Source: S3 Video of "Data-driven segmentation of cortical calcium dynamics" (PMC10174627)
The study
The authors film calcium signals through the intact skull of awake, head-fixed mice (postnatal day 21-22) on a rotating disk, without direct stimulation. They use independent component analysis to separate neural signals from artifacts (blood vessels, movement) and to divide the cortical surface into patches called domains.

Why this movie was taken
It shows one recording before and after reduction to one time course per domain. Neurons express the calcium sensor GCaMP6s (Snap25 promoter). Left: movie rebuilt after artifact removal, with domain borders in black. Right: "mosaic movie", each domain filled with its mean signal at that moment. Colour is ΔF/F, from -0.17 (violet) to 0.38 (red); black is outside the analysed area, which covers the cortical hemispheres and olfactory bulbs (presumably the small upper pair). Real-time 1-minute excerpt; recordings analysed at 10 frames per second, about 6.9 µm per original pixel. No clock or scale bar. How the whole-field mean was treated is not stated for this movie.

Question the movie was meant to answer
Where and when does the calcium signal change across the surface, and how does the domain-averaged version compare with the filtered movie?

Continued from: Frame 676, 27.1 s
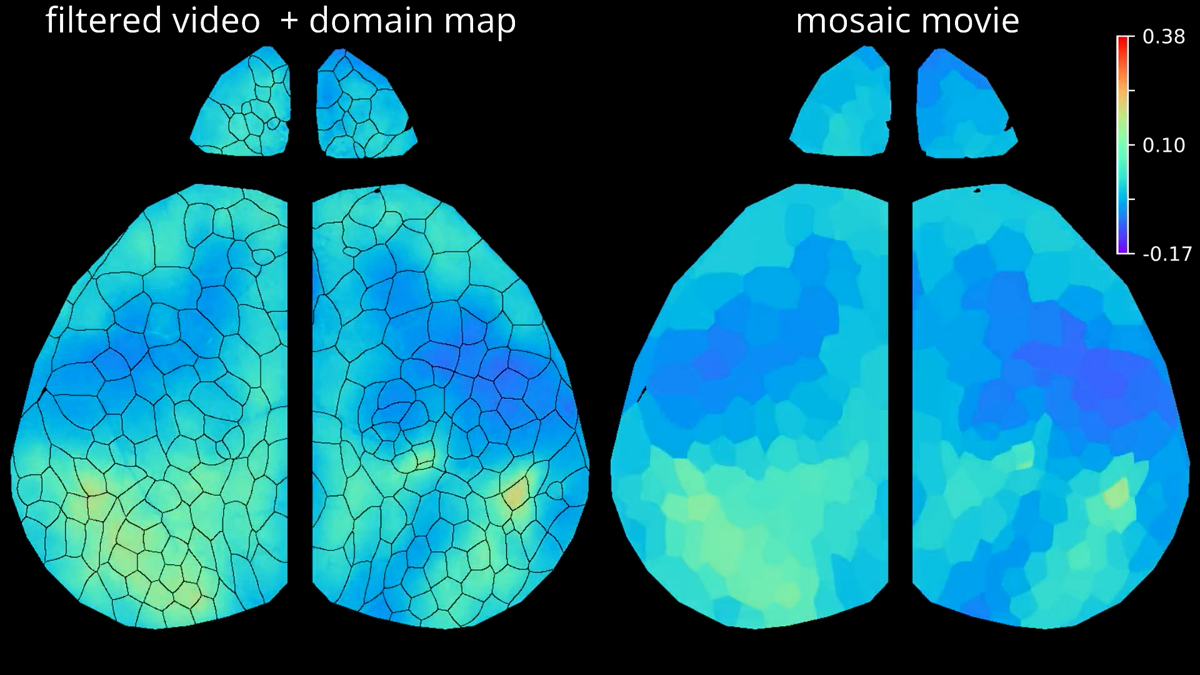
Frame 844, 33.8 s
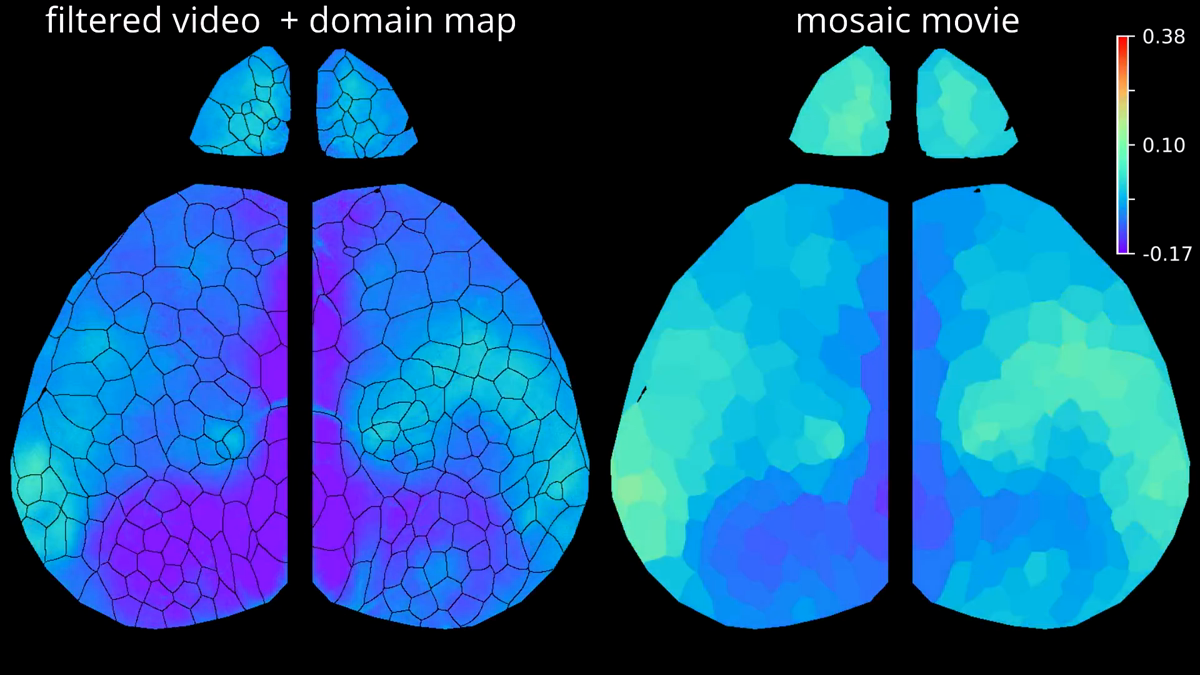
Cortical activity passes through visual, frontal, somatosensory and repeated visual stages, then nearly the whole cortex drops briefly below baseline. One visual area surges to the top of the scale at 28.1-28.3 s. Frontolateral cortex is active on both sides at 29.0 s, mirrored central foci, probably limb cortex, follow at 29.2-29.3 s, and frontal cortex reaches about 0.26-0.31 ΔF/F at 30.4 s. Visual and parietal cortex then fire in separate bilateral pulses at 30.7, 31.6, 32.3 and 32.8 s, divided by lows at about 31.3 and 32.1 s. The first pulse is led by one hemisphere and the last by the other (about 0.33 against 0.22), so neither side holds a fixed lead.

After mirrored lateral activity at 33.4 s, probably barrel cortex, visual and retrosplenial cortex reach the bottom of the scale at 33.6-33.8 s. This lasts a few tenths of a second, too briefly for a sustained fall in arousal; a fast shared drop, a movement or undershoot of the high-pass-filtered mean is likelier.

The mosaic's whole-field mean is nearly constant and the filtered movie's is not, so the mosaic reads lower in the surges and higher now. Frontal and visual cortex are opposed up to now in both, but more weakly with the mean retained (correlation -0.33 against -0.61), so mean removal exaggerates the seesaw without creating all of it.

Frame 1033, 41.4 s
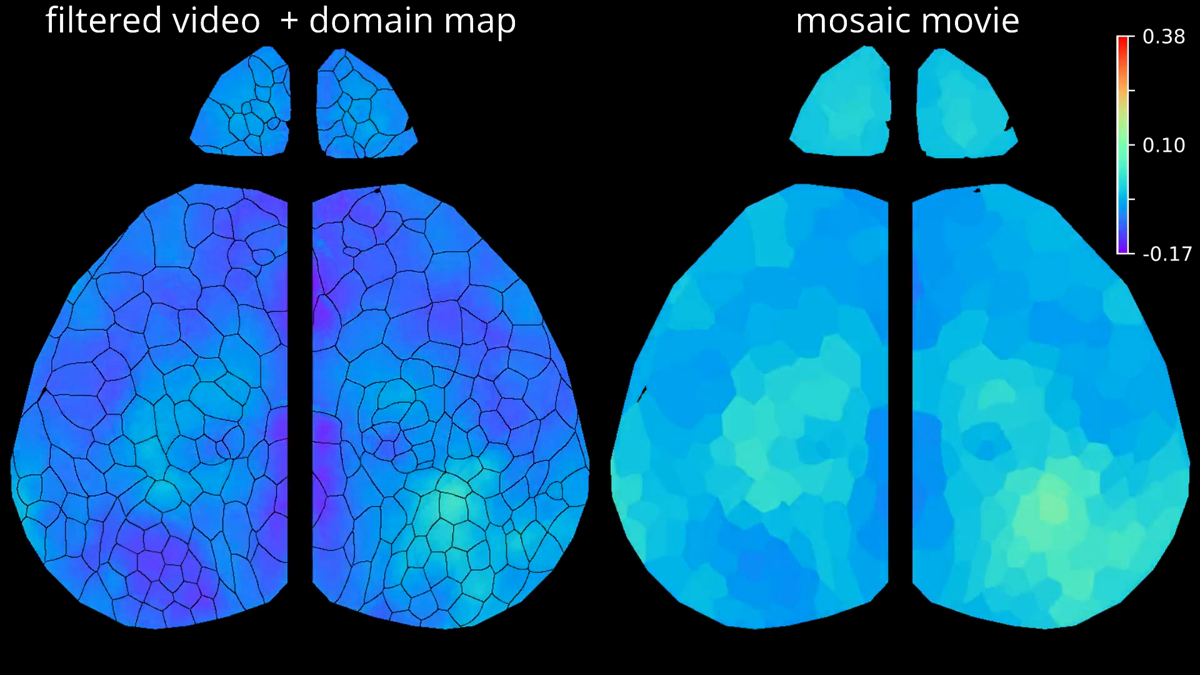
Cortical activity rebounds abruptly from the trough, passes through several combinations of areas, then sinks again. Both visual areas jump from the bottom of the scale to about 0.25 ΔF/F within 0.3 s, peaking at 34.1 s, and both are active again at 34.6 s with parietal cortex. A compact parietal pair of foci follows in one hemisphere at 35.6 s. By 36.0-36.6 s frontal and somatosensory cortex are active on both sides, stopping abruptly at low visual cortex. Running could recruit this territory, though in other mice it often raises visual cortex too, and behaviour is not shown.

Visual cortex then reverses completely: from about -0.15 on both sides at 36.9 s it reaches about 0.35 on both by 37.3 s, one of the strongest bilateral surges so far. As it fades, mirrored central foci, probably limb cortex, are active at 37.6-37.8 s, so the networks can overlap. Visual and retrosplenial cortex sink by 39.0 s, frontal cortex peaks bilaterally near 0.25 at 39.4 s, and a central-parietal band, stronger in one hemisphere, follows at 40.6 s. By 41.4 s only one weak posterior focus remains.

The mosaic reads higher at 38.8 and 41.4 s because its whole-field mean stays nearly constant. Fine dark branches across active frontal cortex suggest residual vessel absorption.

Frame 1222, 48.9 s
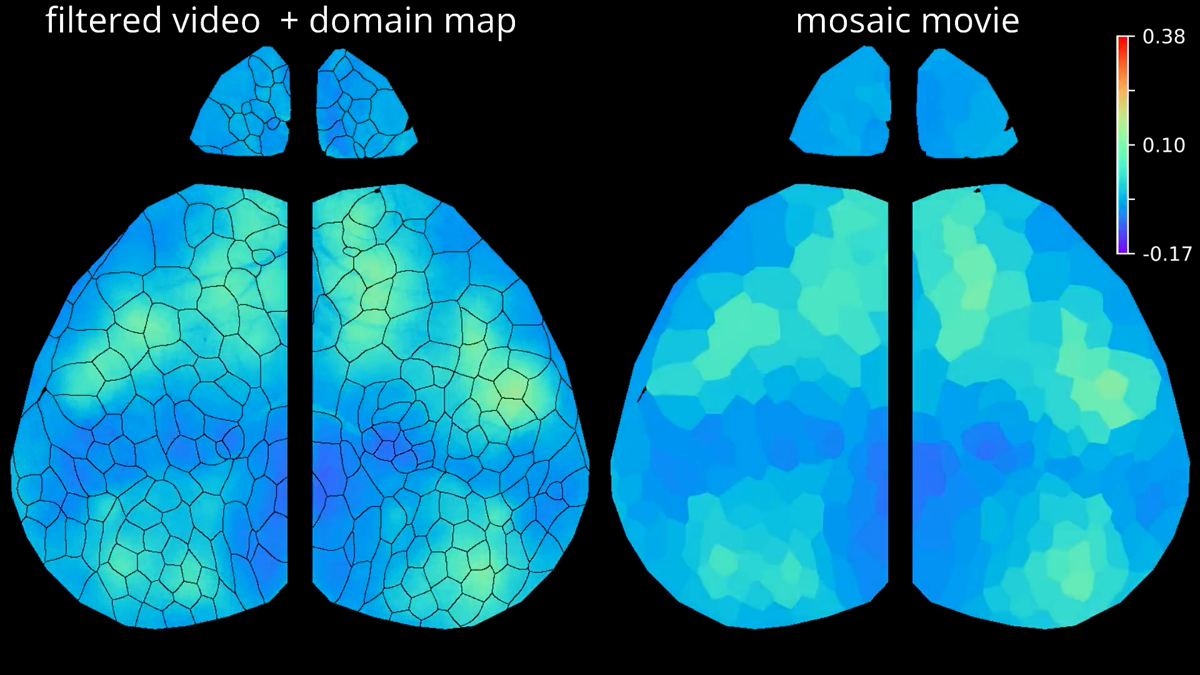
Cortical activity restarts along the midline, not in visual cortex. From 41.6 s a weak central pair of patches grows, and by 41.8-42.0 s both retrosplenial strips, with adjoining limb and medial visual cortex, reach about 0.3 ΔF/F, the strongest medial event so far. The activity then shrinks to posterolateral visual foci, one near 0.35 by 42.6 s, while mirrored lateral patches, probably barrel cortex, fall to the bottom of the scale for about a second. Both olfactory bulbs rise from about -0.08 to slightly above baseline by 42.1 s, just after the medial event. A shared arousal or movement onset, with sniffing, could explain this order, but residual motion remains possible.

Frontolateral cortex takes over at 44.6-45.7 s, reaching about 0.25 on both sides, as visual cortex stays low and the bulbs' front ends sink. It collapses to the bottom by 47.5 s. A parietal and visual surge with retrosplenial cortex follows at 47.8-48.1 s, extending to central and medial frontal cortex by 48.5 s. At 48.9 s medial frontal and lateral foci return with both visual areas, around a low parietal-retrosplenial band, so motor-lateral and visual networks can be active together.

The midline arc stays dark across the bright medial cortex, fitting vessel absorption. The mosaic keeps each map but reads higher at 47.7 s.

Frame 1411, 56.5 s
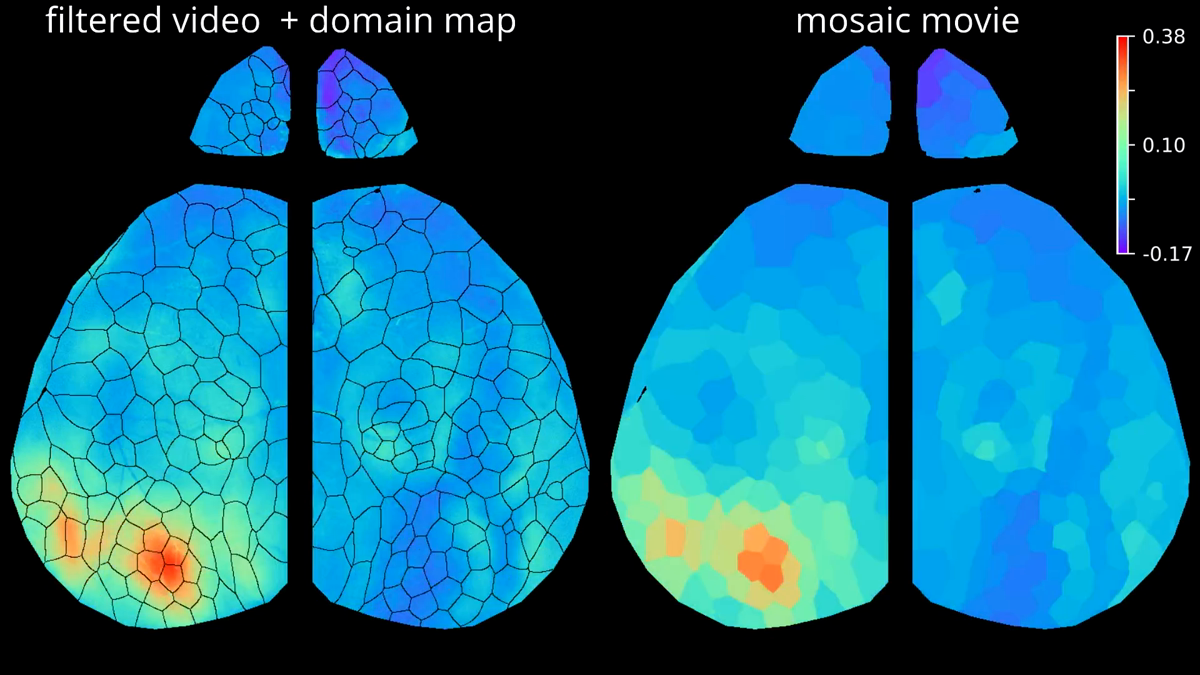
Visual cortex alternates between paired surges, paired troughs and one-sided activity. Medial and posterior cortex fall to the bottom at 49.1-49.2 s, then mirrored lateral patches, probably posterior barrel cortex, are active with parts of posterior cortex at 49.9-50.2 s. Both retrosplenial and medial posterior areas rise together at 51.2-51.3 s (about 0.23 ΔF/F). Both visual areas then form compact troughs by 51.5 s; after a mixed interval they are deeply low together at 53.2-53.5 s.

At 54.0-54.1 s both visual areas reach about 0.3, joined by retrosplenial cortex, while frontolateral cortex is low. A compact posterolateral focus in one hemisphere (perhaps auditory or lateral visual cortex) outlasts them at 54.4 s. By 55.1-55.3 s retrosplenial cortex falls to the bottom and only the opposite occipital pole stays active; both visual areas are low again at 55.8-56.0 s.

The posterolateral focus then reappears first, at 56.0-56.2 s, and the neighbouring visual area joins at 56.3 s and nears 0.35 by 56.5 s while its partner stays low. Recruitment therefore appears to pass from lateral to main visual cortex within one hemisphere, though separate inputs could produce the same order. A haemodynamic undershoot may deepen the retrosplenial trough.

The mosaic reads lower at 54.0 s and higher at 51.5 and 55.2 s, as its nearly constant mean predicts.

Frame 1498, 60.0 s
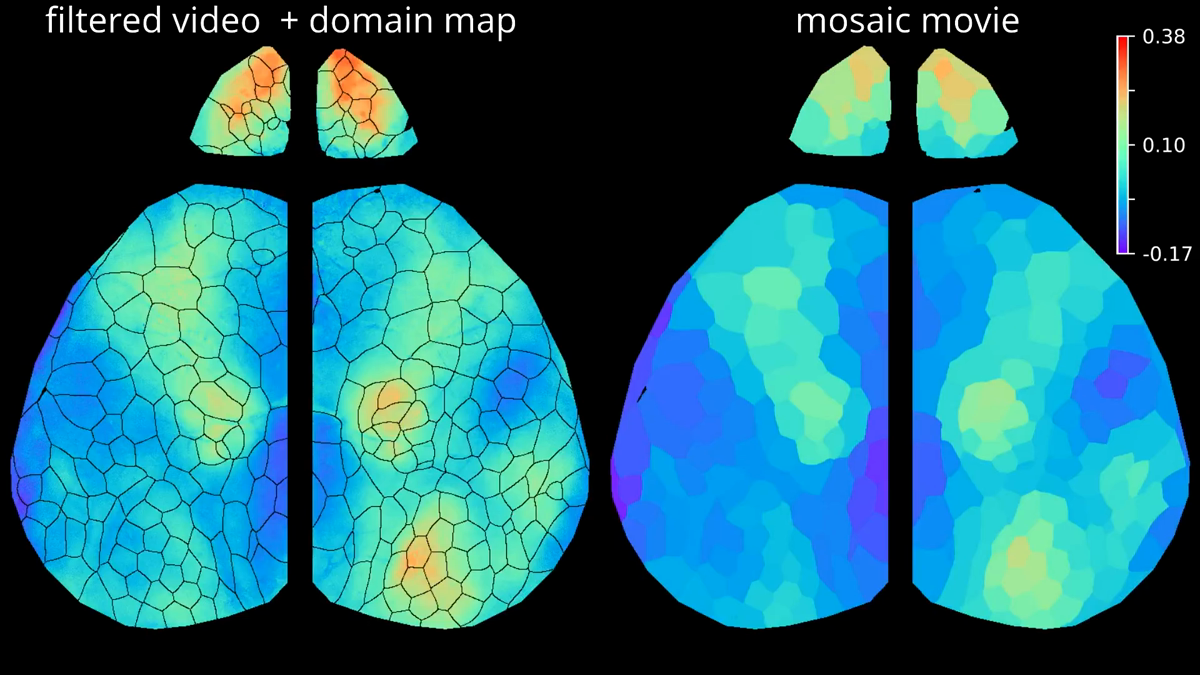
The whole recorded field darkens abruptly, then both olfactory bulbs brighten with motor and limb cortex. The leading visual area grows to the top of the scale by 56.8 s and its partner joins it. Medial frontal and lateral foci follow at 57.1 s. The former leader reaches the bottom of the scale by 58.2-58.8 s, while both frontolateral regions climb to about 0.3 ΔF/F at 58.9-59.2 s. Retrosplenial and visual cortex are then active together as central motor cortex is low.

From 59.5 to 59.9 s almost all cortex and both bulbs sink toward the bottom of the scale, the largest whole-field fall in the minute (mean about -0.15). The mosaic, with its nearly constant mean, stays near baseline, so this is a shared change rather than inhibition of particular areas. At 60.0 s the map is replaced within one sample: both bulbs average about 0.17, with foci near 0.3, alongside paired central foci, probably limb cortex, and one visual area.

Sniffing and a limb movement starting together could cause this. But such an abrupt jump in both bulbs also fits residual motion, and in the authors' companion movies similar troughs can come before sharp rises because the added mean is high-pass filtered. The mosaic keeps the bulb response but reads lower. What follows is not shown.

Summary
The dorsal cortex of this awake mouse works as a set of areas linked locally, across the callosum and with the thalamus. Its neurons' calcium, reported by GCaMP6s, shows these areas activating in brief, shifting, mostly bilateral combinations without a delivered stimulus. Frontolateral cortex, probably motor and orofacial, led at 0.0 s. Probable visual cortex surged repeatedly, including at 3.7, 8.1, 11.5, 14.3, 17.0, 28.2, 34.1, 37.3, 54.1 and 56.8 s, often unequally and with changing leaders. A strong midline event, probably retrosplenial with limb and medial visual cortex, came at 41.8 s. Front and back tended to alternate, but at 19.5 and 48.9 s they were active together, so there are more than two states. Most transitions looked like network switches; 8.3-9.4 s allowed, but did not prove, forward passage through parietal cortex. Probable limb cortex formed mirrored foci at 6.5, 29.3, 37.7 and 60.0 s. Nearly the whole cortex fell for a few tenths of a second at 33.8, 41.4 and, most strongly, 59.5-59.9 s, just before the olfactory bulbs brightened. Arousal, movement and thalamic drive could select these states, but none was shown.

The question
The movie answers this well for where, and largely for when. Visual (8.1, 37.3 s), frontolateral (45.2 s), medial posterior (41.8 s) and limb cortex (60.0 s) change in recognisable patches, usually for a few tenths of a second. Some falls outpace expected GCaMP6s decay, partly because whole-field changes add to them.

The mosaic keeps the layout, order and asymmetry of activity (typical map correlation with the filtered movie 0.96, best with no time shift). It trims peaks (0.0 s) and averages away fine structure such as the midline vessel arc. Absolute levels differ because the mosaic's whole-field mean is nearly constant, while the filtered movie appears to keep whole-field changes faster than about 0.5 Hz, as in the authors' companion movies. Neither can therefore show a sustained brain-wide rise or fall. Removing the mean also strengthens the front-back opposition, from about -0.34 to -0.61. Area names and neural origin remain inferred.

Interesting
1. The visual areas usually rise together, but either hemisphere can lead (8.1, 11.5 s) or act almost alone (7.0, 10.5, 22.5, 56.5 s). Less bilateral activity in monocular visual cortex is known from other mice (PMC6510533), and callosal activity and barrel-cortex coupling fall during whisking (PMC8253780). I am confident of the asymmetry, but not its cause. Silencing the callosum or one visual thalamus while tracking eyes and whiskers would test this.

2. The bulbs rise twice after a whole-field trough: modestly at 42.1 s, following central and midline activation, and strongly at 60.0 s with paired, probable limb foci. Sniffing may accompany a movement or arousal onset. Confidence is low: the second rise comes within one sample at the end of the movie, limb foci at 6.5 s came without one, and motion or filtering of the whole-field mean could contribute. Recording respiration and limb movement, with a calcium-independent fluorescence control, would help.

3. Medial cortex, probably retrosplenial, reaches about 0.3 ΔF/F on both sides at 41.8 s and joins visual cortex at 54.1 s, but lies at the bottom of the scale by 55.2 s while one occipital pole stays active. It may leave the visual network early, or blood may absorb its fluorescence. Confidence is moderate for the pattern and low for the mechanism. Haemodynamic correction with simultaneous electrode recordings would separate these.

